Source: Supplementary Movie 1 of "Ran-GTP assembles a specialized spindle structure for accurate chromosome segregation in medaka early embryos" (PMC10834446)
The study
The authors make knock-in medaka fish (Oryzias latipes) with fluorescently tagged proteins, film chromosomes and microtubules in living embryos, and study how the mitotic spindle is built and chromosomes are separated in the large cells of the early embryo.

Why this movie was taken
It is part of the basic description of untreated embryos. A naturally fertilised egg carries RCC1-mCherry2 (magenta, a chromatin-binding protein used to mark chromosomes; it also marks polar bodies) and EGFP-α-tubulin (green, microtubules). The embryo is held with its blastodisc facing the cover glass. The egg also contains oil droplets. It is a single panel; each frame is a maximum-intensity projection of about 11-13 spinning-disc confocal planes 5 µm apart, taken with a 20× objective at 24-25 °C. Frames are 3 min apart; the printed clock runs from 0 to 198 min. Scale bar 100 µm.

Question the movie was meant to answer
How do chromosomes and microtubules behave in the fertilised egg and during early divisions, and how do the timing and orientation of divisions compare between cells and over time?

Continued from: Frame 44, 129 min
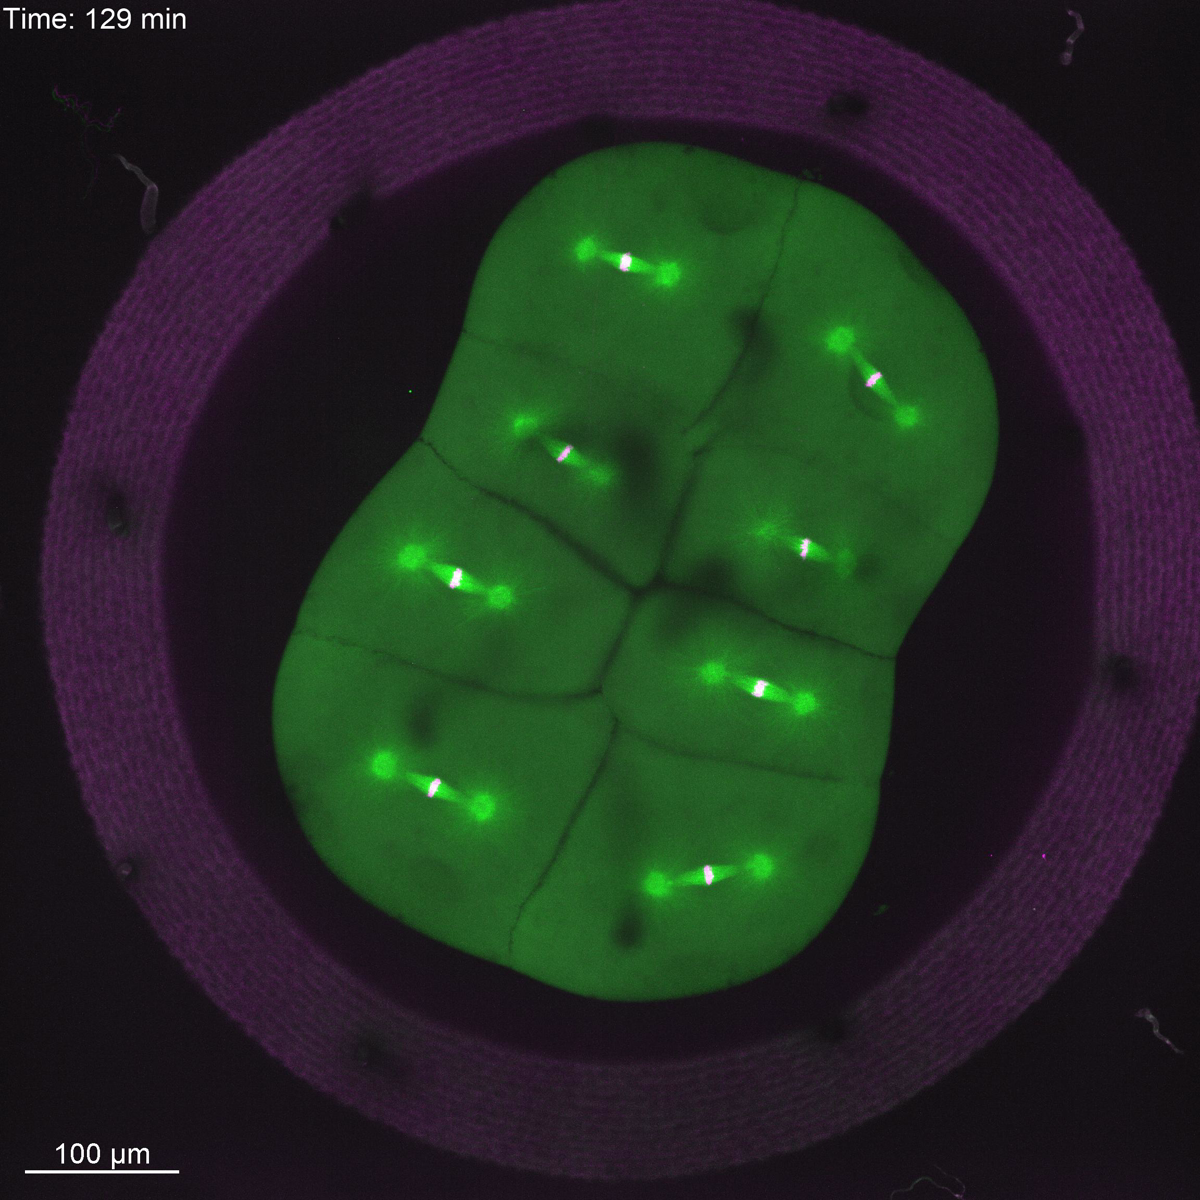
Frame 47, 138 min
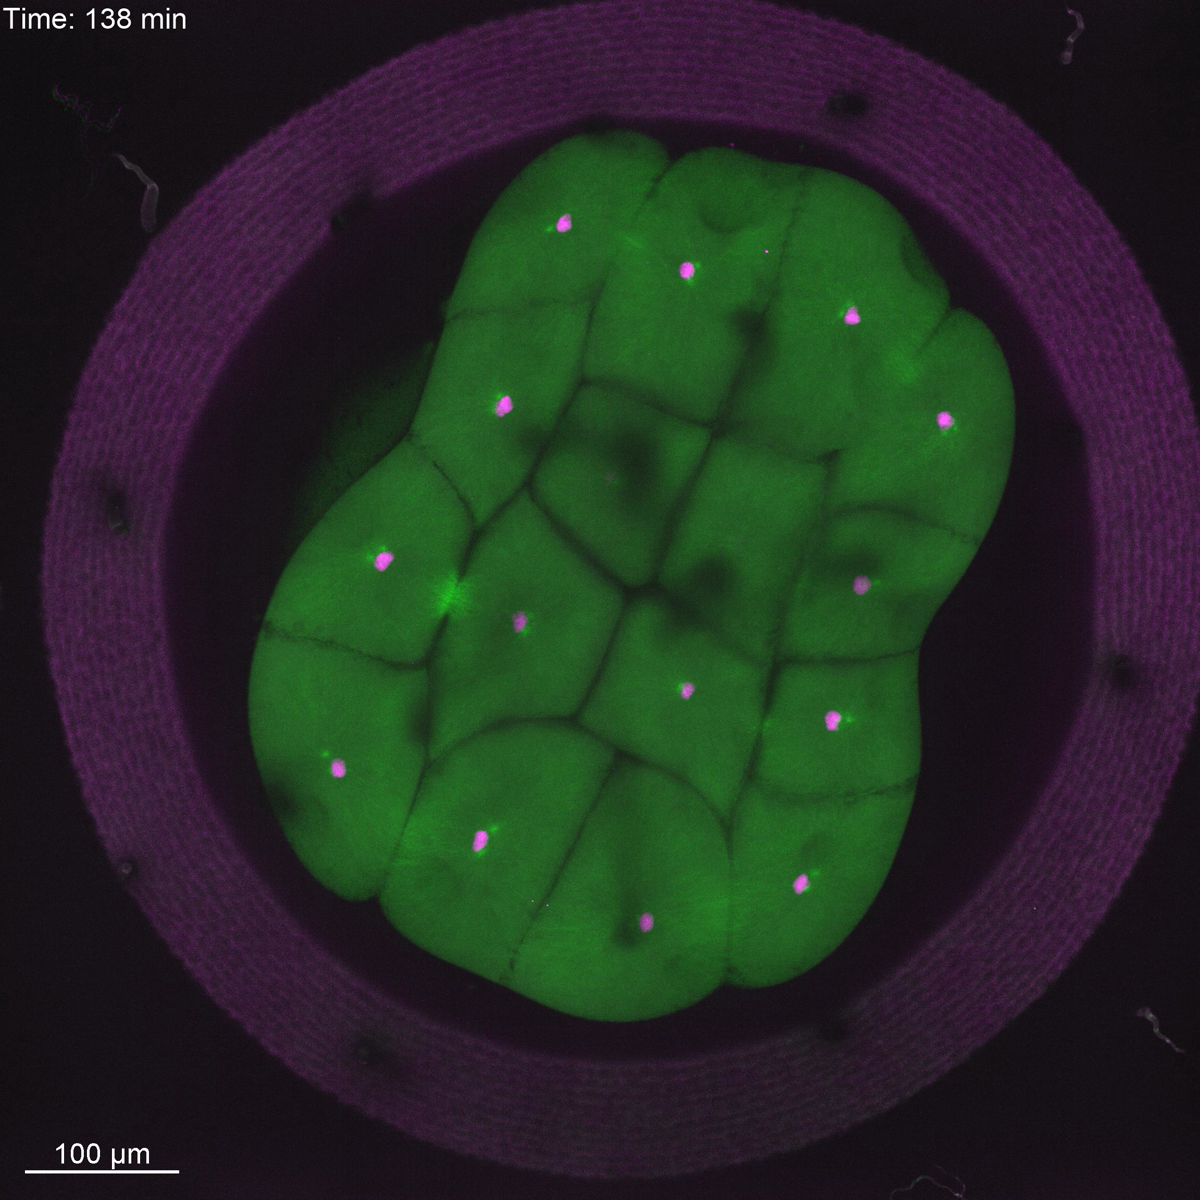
The eight blastomeres separate their sister chromosomes and cleave into sixteen, giving a skewed four-by-four array in which twelve outer cells surround four inner ones. In all of them sisters have parted by 132 min, 30 min after the previous anaphase, while the EGFP-α-tubulin asters disperse. In the clearest cells RCC1-mCherry2 masses separate from 30-34 µm to 69-74 at 135 min and about 97-104 now. They peak near 13 µm/min, slower than before, perhaps because smaller cells limit aster growth. The two end cells that were late at 123 min trail again (about 22, then 48-53 µm), a lag of under one frame; the end cells at the opposite pole do not.

Inner cells already have furrows at 135 min, while end cells are only denting. Furrows followed anaphase by about 12, 9, 6 and now 3-6 min across the four divisions, probably because microtubule signals reach a nearer cortex sooner. Tubulin left between sisters persists as a radiating focus at one new boundary, probably a spindle-midzone remnant. Two inner nuclei are faint or missing, probably lying deeper after tilted divisions, although a fixed shadow over the cap also dims at least one of them. The next spindle axes are not yet readable.

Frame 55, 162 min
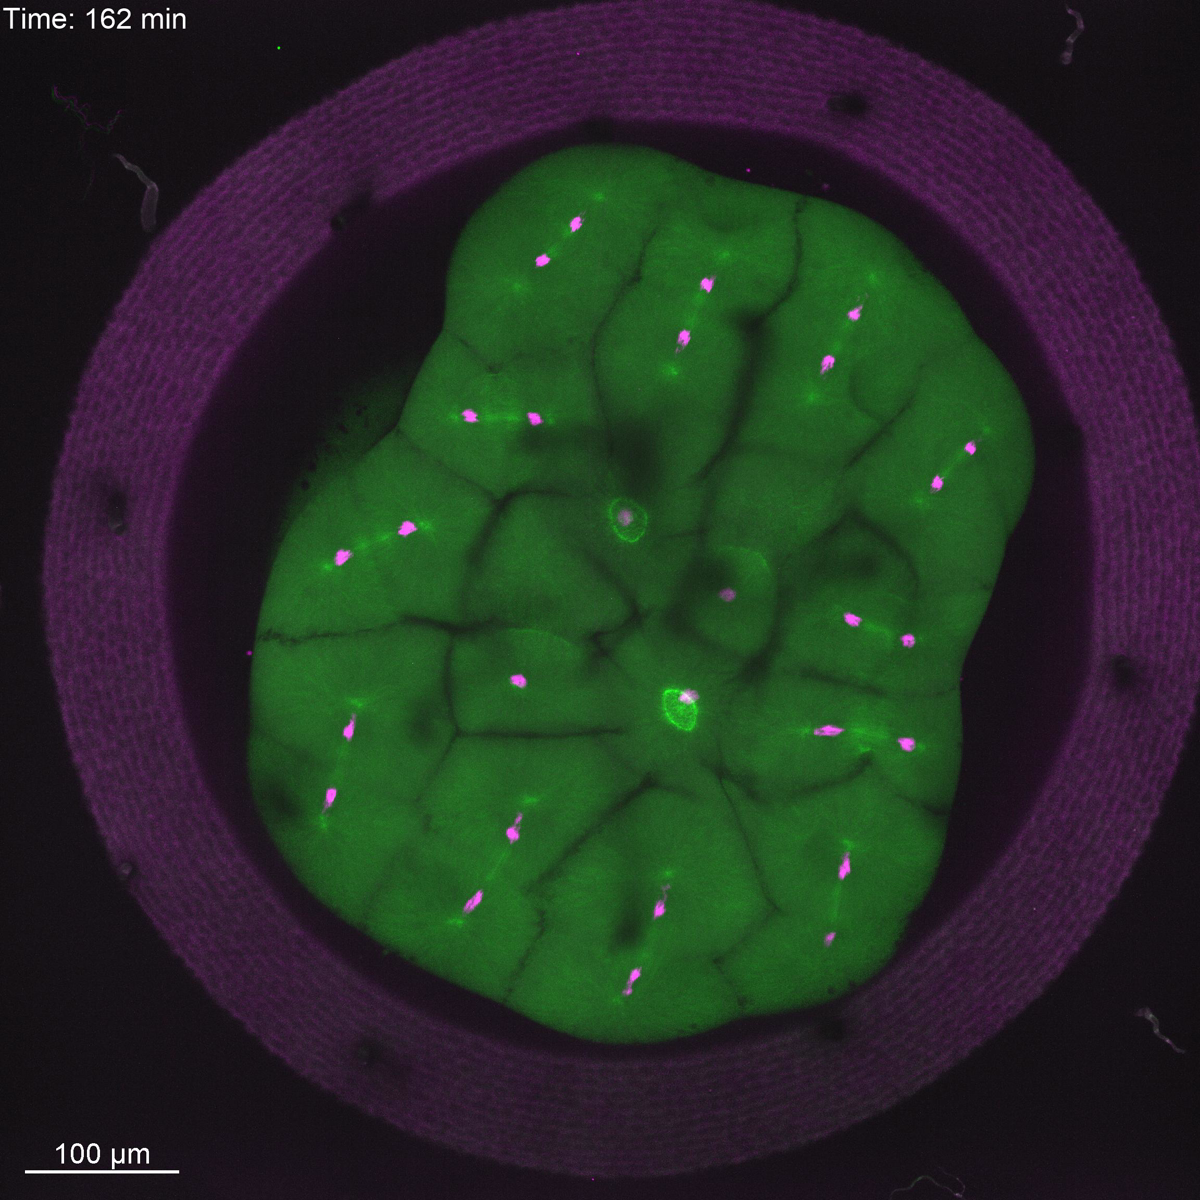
The sixteen blastomeres enter a fifth mitosis in which orientation depends on position: the twelve outer cells divide in the plane of the cap, while the inner cells tilt toward the depth axis, two of them clearly, probably beginning a second cell layer. All have mitotic EGFP-α-tubulin foci or spindles by 150 min, and the inner nuclei that were faint or missing reappear. Two inner spindles are seen end-on, as round chromatin over one aster; a third is oblique; the fourth shows an edge-on plate and, at 159 min, sisters about 29 µm apart in projection with one already fading, so it divides obliquely. Inner cells condense chromatin first, a lead of about one frame.

By 159 min most outer sisters have parted, by 18-25 µm in the leading half of the cap but only 11-13 in two cells of the trailing half, where two end cells are still unseparated. They now stand 32-53 µm apart in the same order. In fixed medaka embryos asynchrony also first appears at this division (PMC3131289). Outer chromatin tapers poleward and thin midzone microtubules link sisters, with no clear furrows in most cells.

Each inner cell now shows one chromatin mass, its sister probably outside the imaged depth. Tubulin rings or arcs, the tightest about 25 µm across, probably outline near-horizontal furrows closing around midzones. Lateral crowding may make depth these cells' longest axis, which large asters would follow.

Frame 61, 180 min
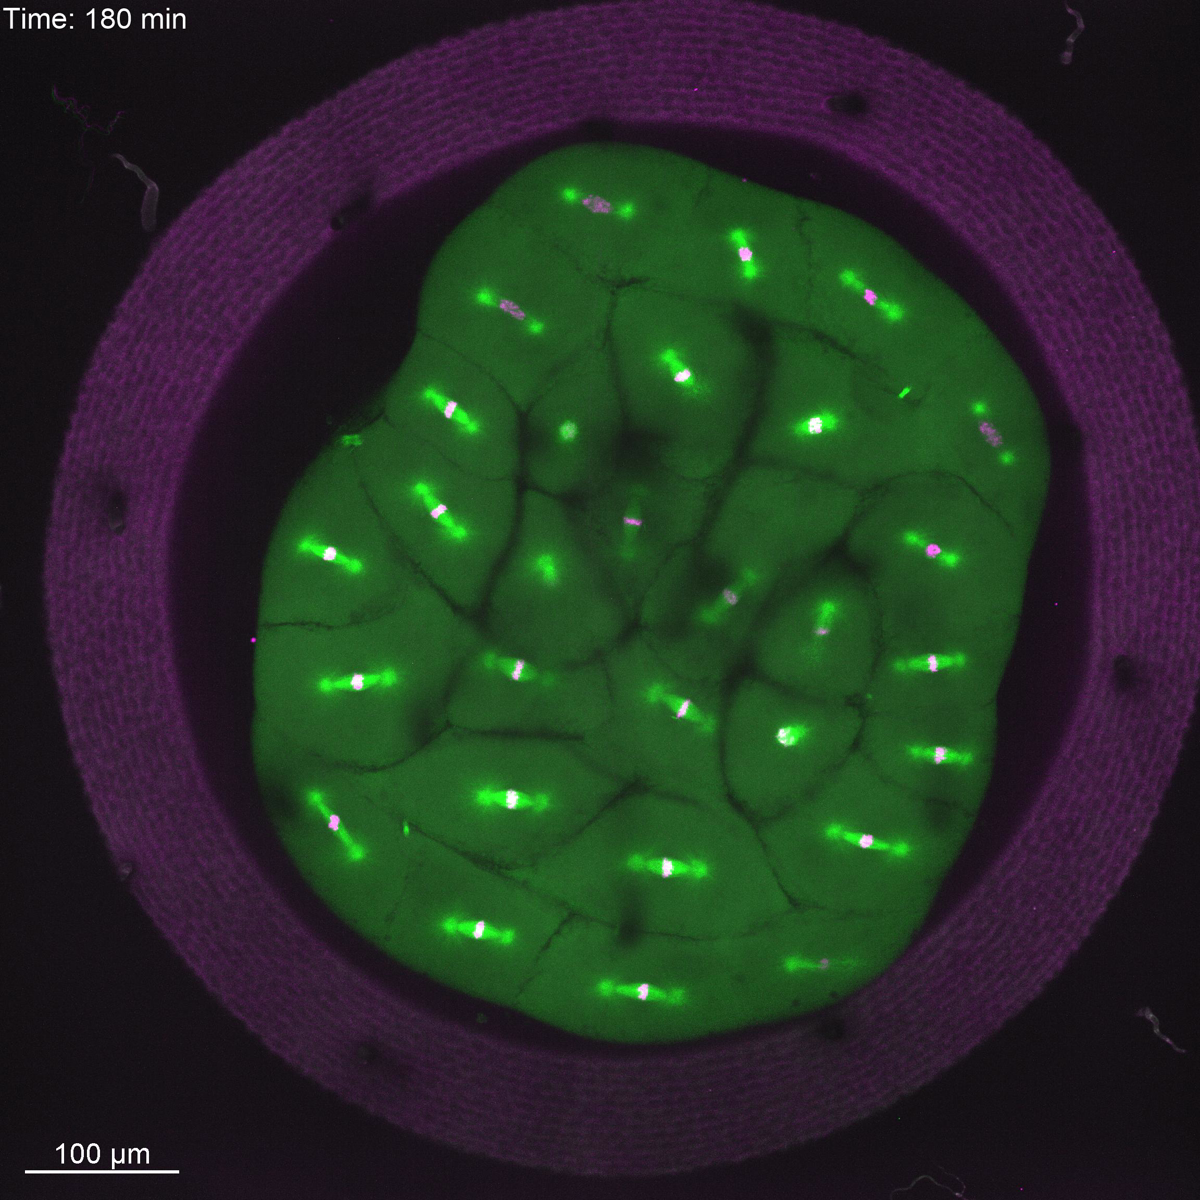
The sixteen blastomeres complete their fifth division and enter a sixth mitosis whose axes depend on position. In the inner cells, the tight EGFP-α-tubulin rings collapse to small discs by 165 min and to dots by 168-171, supporting near-horizontal furrows closing around midzones. Outer-cell midzones narrow into bow-ties, then bars, some persisting at new boundaries as midbody-like remnants.

The four visible inner daughters now hold spindles largely in the cap plane, turned from their mothers' depth or oblique axis. Several inward daughters of outer cells instead show end-on or tilted spindles, probably beginning to divide in depth. Orthogonal turning is no longer universal: spindles at one flank repeat their mothers' axis. A tubulin focus without visible chromatin lies in the cell where the oblique inner division left no visible nucleus, so it probably belongs to that deeper sister.

Inner cells compact their RCC1-mCherry2 chromatin into plates by 177 min and most outer cells by 180, but three end cells remain unaligned. All three descend from the two mothers that were still unseparated at 159 min, at the pole that has trailed since the third division. The lag is therefore passed down the lineage and now exceeds one frame, perhaps reflecting local differences in cell-cycle timing.

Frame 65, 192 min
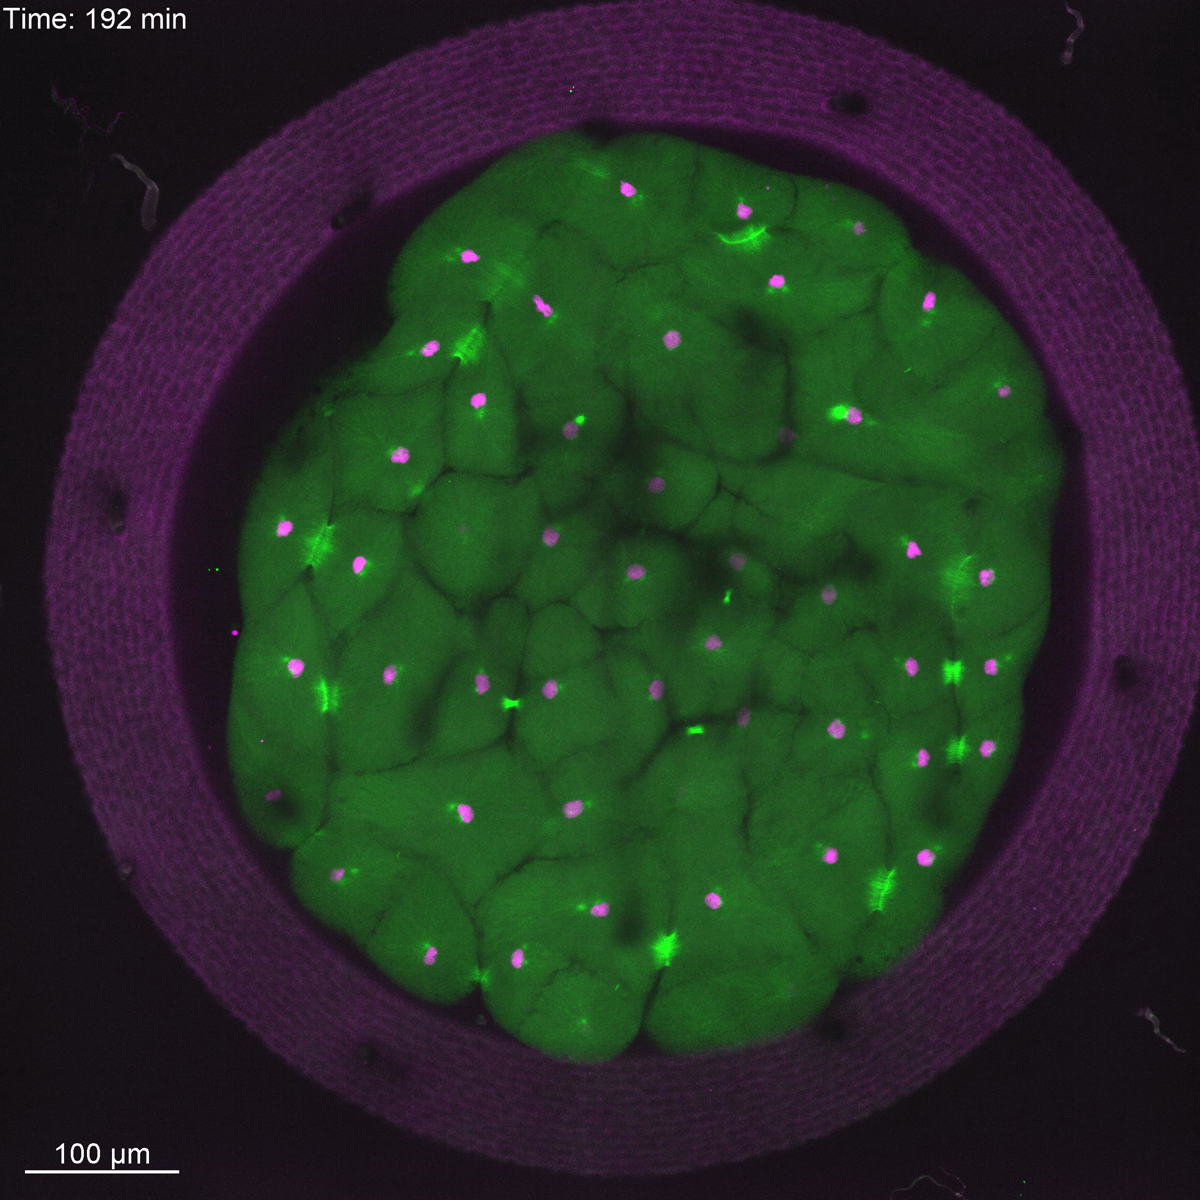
The blastomeres complete their sixth chromosome segregation as a wave from the centre outward, and most begin cleaving toward 64 cells. The four visible inner daughters part sisters by 183 min, most others by 186 and the slow end cells by 189, so the spread is now about two frames. In other medaka embryos, too, mitosis begins to run from central to peripheral cells at this division (PMC3131289). The three late cells align by 183 min: they are delayed, not arrested.

Some depth-oriented axes are set late. One inward cell's spindle, tilted at 180 min, tips further: at 183 its chromatin is a broad rosette with one aster still offset to the side, and by 186 it looks almost end-on, so it probably rotates during metaphase. By 189 min EGFP-α-tubulin rings or arcs surround single chromatin masses in a few such cells, the widest nearly 50 µm across, supporting depth division; one tightens to a dot by 192.

In clear in-plane divisions, RCC1-mCherry2 masses peak near 11-12 µm/min and now sit about 45-75 µm apart, well short of earlier cycles, as smaller cells would require. Inner cells show furrows about 3 min after anaphase and compact midbody-like remnants; many outer midzones remain broad brushes, fitting later cytokinesis.

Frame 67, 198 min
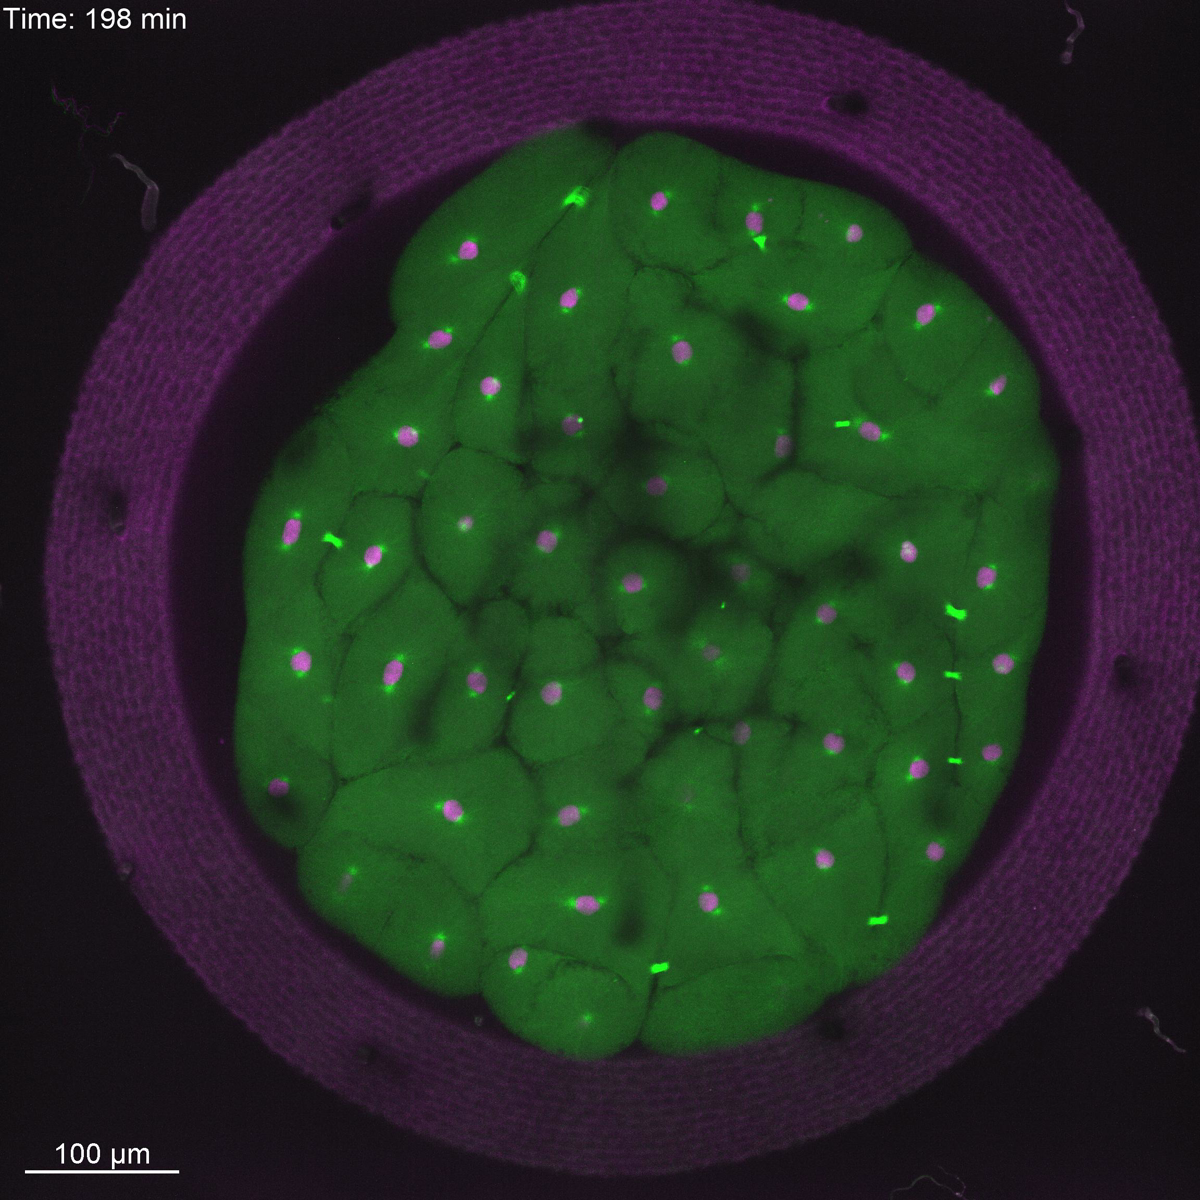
Most blastomeres finish cleaving and re-form nuclei already provided with centrosomes for a seventh mitosis, but no spindle has assembled by the movie's end. In-plane sister chromatin now drifts at most about 2-3 µm/min, against 11-12 at peak. RCC1-mCherry2 masses dim and swell from about 9-10 to 12 µm, fitting decondensation.

Furrows squeeze the broad EGFP-α-tubulin brushes into short bars, often off-centre: two shift about 20 µm along the new boundary. At the slow end of the cap, two midzones travel 50-60 µm in 6 min, both the same way, and end as curved arcs, probably swept along by furrows closing mainly from one side. They remain wider than elsewhere, so the lag persists through cytokinesis.

Paired tubulin foci often lie across the previous division axis, foretelling another turn, but one broad outer cell's pair lies nearly along it, perhaps following cell shape. One nucleus comes into view in a cell that seemed almost empty, supporting the view that missing nuclei lay outside the imaged depth. Only about 45-50 nuclei can be seen at once, so a full 64-cell count cannot be confirmed.

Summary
The fertilised egg uses microtubule asters to bring its chromatin together, centre it and then space the daughter nuclei, while compact spindles segregate chromosomes in cells many times their size. From 0 to 21 min, two RCC1-mCherry2 bodies meet, probably as pronuclei, the dim one moving mostly toward the one that bears a tubulin focus; two foci flank the joined chromatin by 9 min and oil droplets leave the animal cap. The first spindle, about 48 µm between poles, is present by 27 min. By 36 min sisters have parted, and by 48 min they are 150 µm apart as asters expand; a furrow follows. Nuclei swell and gain paired tubulin foci that foretell the next axis, and the cycle repeats. Sister separation is first visible at about 36, 72, 102, 132, 159-162 and 183-189 min, so cycles shorten from about 36 to 24-30 min, as expected of maternal control. Two, four, eight and sixteen cells form by about 57, 84, 114 and 138 min. At least two of the four inner cells then apparently divide in depth, and by 198 min most cells are completing cleavage towards 64.

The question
The movie answers clearly for the first four divisions and partly afterwards. Chromosomes align on compact spindles (27-33, 66-69, 96, 126-129 min), separate far beyond spindle length as asters spread (42-48, 78-84 min), then re-form nuclei. Axes turn about 90° at each early division (57-63, 84-96, 114-123 min), giving a skewed four-by-four array at 138 min. Cells stay synchronous within one frame for four divisions, but from the third one half of the cap trails slightly (sisters 17 against 23-25 µm apart at 102 min). Its end cells are a full frame late at the fifth anaphase (159-162 min), and the sixth spreads over about two frames, centre first (183-189 min). Depth divisions from 150 min are inferred from projections, so late axes and cell counts remain uncertain. Pronuclear identity and the forces involved are not shown.

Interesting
First, centrosomes move beyond the spindle ends before anaphase in each of the first four mitoses: tubulin foci separate from 48 to 67 µm in the first and from about 40 to 70-79 µm in the second, while bright fibres stay near 40-45 µm. Pole focusing may be loosely coupled to centrosomes. The observation is firm, the cause is not; image a centrosome marker with NuMA, and inhibit dynein or cut astral microtubules.

Second, division timing may be inherited: the late cells at 180 min descend from end cells that trailed at 159, 132 and, as their ancestors, 102 min, all on one side of the first cleavage. This could reflect cell size, local cytoplasm or a mitotic wave. Other medaka embryos also desynchronise at the fifth division, usually centre first but sometimes from one pole to the other (PMC3131289). I am moderately confident, from one embryo; track lineages in several embryos with a Cdk1 sensor and alter cell volume.

Third, inner cells turn toward depth at the fifth division, two clearly and two obliquely, and one later spindle appears to tip toward depth during metaphase (180-186 min). Crowding may redirect asters. Confidence is moderate for depth division and low for late rotation; test with light-sheet imaging and by deforming or removing neighbours.

